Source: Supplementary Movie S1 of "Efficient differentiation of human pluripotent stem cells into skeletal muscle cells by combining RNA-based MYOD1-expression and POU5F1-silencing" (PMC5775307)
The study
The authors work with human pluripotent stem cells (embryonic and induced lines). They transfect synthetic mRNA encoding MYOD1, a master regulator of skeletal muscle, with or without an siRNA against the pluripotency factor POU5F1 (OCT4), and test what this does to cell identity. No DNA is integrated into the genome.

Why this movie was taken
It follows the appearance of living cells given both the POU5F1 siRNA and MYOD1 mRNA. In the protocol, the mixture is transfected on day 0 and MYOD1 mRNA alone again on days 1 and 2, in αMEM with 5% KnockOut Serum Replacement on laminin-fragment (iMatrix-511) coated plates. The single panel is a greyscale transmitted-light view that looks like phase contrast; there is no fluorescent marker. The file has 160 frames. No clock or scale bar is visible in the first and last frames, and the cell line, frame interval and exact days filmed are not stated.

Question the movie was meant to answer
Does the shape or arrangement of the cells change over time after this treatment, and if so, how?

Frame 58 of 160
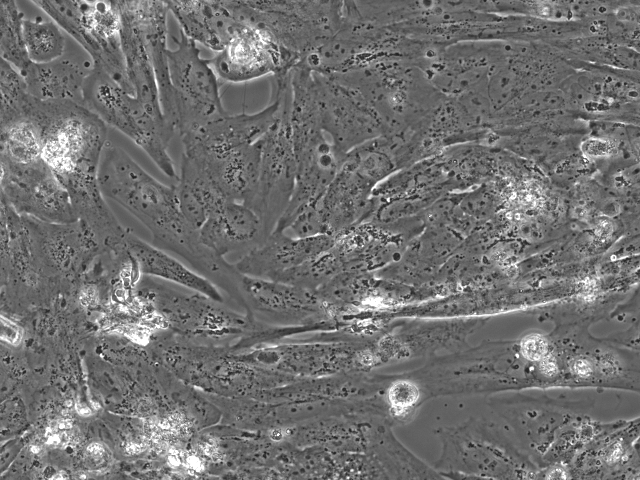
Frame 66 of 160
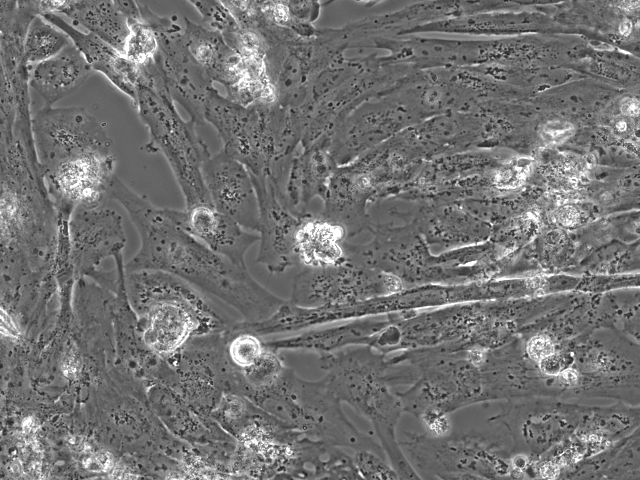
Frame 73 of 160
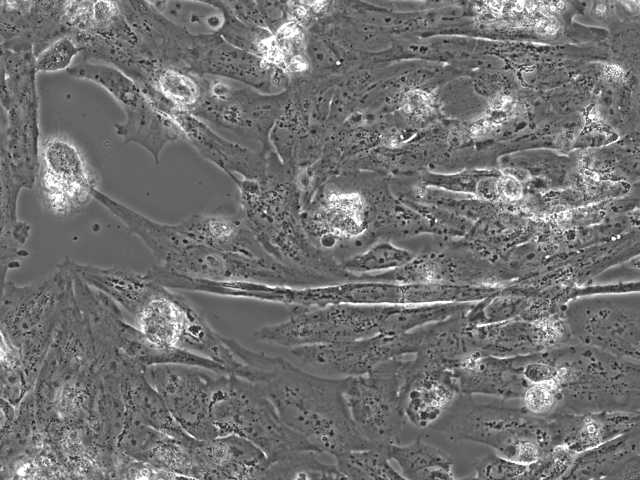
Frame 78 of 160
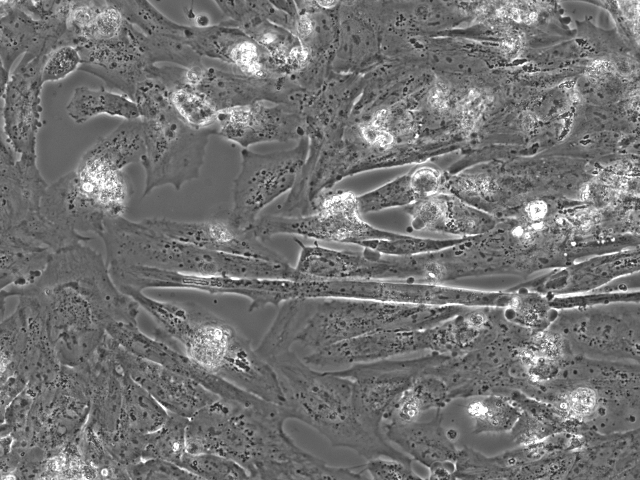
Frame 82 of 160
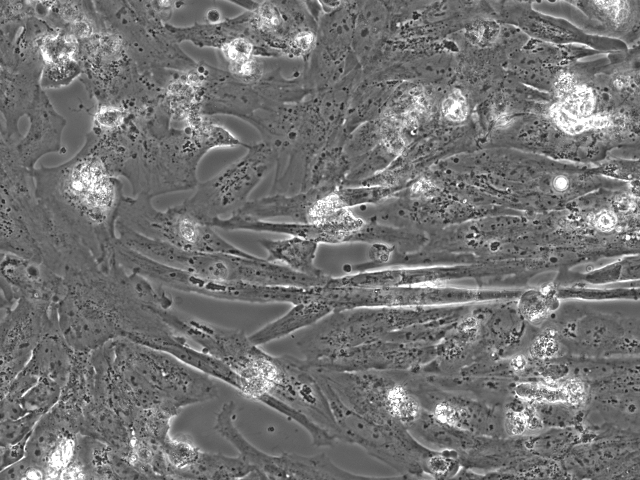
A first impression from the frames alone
The largest tear opens where two differently aligned domains meet, and the healed tissue takes one axis. Seen: by frames 60-66 the left cells run steeply while the tract runs near-horizontally. The big gap opens between them (64-73), and by 88-93 the refilled area lies along the diagonal feeding the bundle. Established: aligned spindle-cell layers behave like nematics, and orientation mismatches concentrate stress. Inference: tearing may be how the layer removes a domain wall, by breaking adhesion at the mismatch and letting cells re-spread under the dominant domain's guidance. The notes record re-healing along a new axis but not that the tear lies at the mismatch.

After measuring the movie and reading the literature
Muscle-sheet gap did not clearly follow domain border
The largest gap in this sheet of stem cells turning into muscle began as two slits between roughly parallel cells, and across the movie 35 new gaps showed no measurable preference for borders between differently aligned groups, so the idea that tearing removes such borders is not supported.

What cannot be tested comes first: one field, one large gap, no force data, no second suitable movie. Any cause is inference.

The movie shows human pluripotent cells becoming muscle-like. A nearly closed sheet with differently oriented patches becomes almost uniformly aligned. The first reader proposed that the largest gap opened where two patches met and that tearing may remove such borders.

The gap is real: bare area in the upper left grew from zero at frame 56 to 15,872 pixels at frame 73 and had nearly closed by 82. Differently aligned patches were present. But it began as two slits between diagonal neighbours, 2-17 degrees from the orientation just before. Its two sides differed by a median of 11-16 degrees at frames 50-60 and 76 at frame 78, after opening; the early figure varies with box placement, 0-51 degrees. So mismatch across the gap mostly followed its opening. A strong border between the right flank and the tract lay close by, however.

Across the movie, 35 new gaps had a mean mismatch percentile of 0.53 (p=0.54), and alternative settings stayed non-significant. The test would probably reveal an effect in 40% of gaps, but not reliably one in 30%.

Elongated gaps tend to follow the cell grain: 27 of 32 within 30 degrees, against 62% at random places. Early on it is 10 of 14 against 42%; with older orientation frames only 8 of 14 against 45%, not significant. The grain rule is therefore modest, and weak in the period of interest.

The gap was largest when a flat cell rounded up, then lamellae refilled it. The healed left side took 147-150 degrees, close to its 144 degrees at frame 43, and a bend of about 30 degrees to the tract remained. Regions with little gap turned too, while global order rose from 0.33 to 0.84, so tearing was not needed for alignment there. Roughly 28% of left-strip points came from outside the field.

The source paper's text passages, Figs 1, 2, 3, 5 and 7 and supplementary text do not mention gaps. Rising order with defect loss in muscle formation is published in PMC13594122; defect-triggered holes in epithelium are discussed in PMC13469578.

The most likely reading is ordinary slit opening and refilling in a maturing sheet (about 0.6). One coincidence survives: the nearby flank-tract mismatch vanished during this episode, in one event of unknown cause.

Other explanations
1. Domain-wall tearing that removes the wall (first reader): 0.12. For: flank-tract mismatch of 59-88 deg lay nearby and disappeared as the gap opened and filled; slight, non-significant excess with a fine gradient measure (percentiles 0.56-0.58, p 0.08-0.14). Against: 35 gaps have mean mismatch percentile 0.53 (p=0.54); distance to walls matches random (p 0.48-0.98). Positive control: a synthetic 90-deg wall scores 88 deg versus 31-35 inside. But real visible walls score unevenly (percentiles 0.10-0.86 at hand-placed points), and power is 0.84 for a 40% effect, 0.55 for 30% and 0.31 for 20%. A minority effect is not excluded.
2. Cells drifting in replace the left cells: 0.35 as a contributor (can act together with the others). For: 28% of left-strip points at frame 91 trace back off-field; net rightward flow about 47 px over 36 frames. Against: 72% remain in view and the debris clump stays at x 64-101. The flow misplaced that clump by tens of px, so the percentage is rough.
3. One rounding cell makes the whole gap: 0.13. Explains the peak at 73, not the opening from 57-59.
4. Imaging artefact: below 0.02.

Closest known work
Nearest: PMC13594122 (opened in passages). Primary myoblasts becoming myotubes: nematic domains expand, order rises, opposite defects annihilate, by phase contrast. Same: alignment rises and mismatches vanish, without tears being invoked in the passages read. Differs: primary myoblasts, with many fields and force measurements; no gap analysis found.
PMC13469578 (opened in passages): simulations, citing MDCK experiments, where orientation defects concentrate strain, trigger holes, and holes may heal; high friction suppresses them. Same: the mismatch-to-hole idea. Differs: epithelium; no preference for mismatches found here.
PMC10019763 (opened in passages): C2C12 domains and defects lead to crisscross bilayering, not tears.
PMC11047953 (not opened; search listing only): contraction can detach human iPSC-derived muscle.
Left as new: only a weak, one-field description that gap axes tend to follow the cell grain. I opened no paper measuring exactly that, and did not search for it specifically.

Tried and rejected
Drift or splice check: small shifts only. Mismatch at 25 and 45 px and local order: null. Orientation gradient and wall distance at three gap thresholds and two smoothings: null, closest p=0.08. Re-check of my own claims: the early grain effect fails with a longer lag (8 of 14, p=0.23), and the pre-tear left-flank mismatch depends on box choice (0-51 deg), so both claims were narrowed. Dense flow: warp correlation 0.81-0.91 but it loses fast pieces, approximate only. Movie S2: unsuitable. Searches 21 and 22 were mostly unrelated.

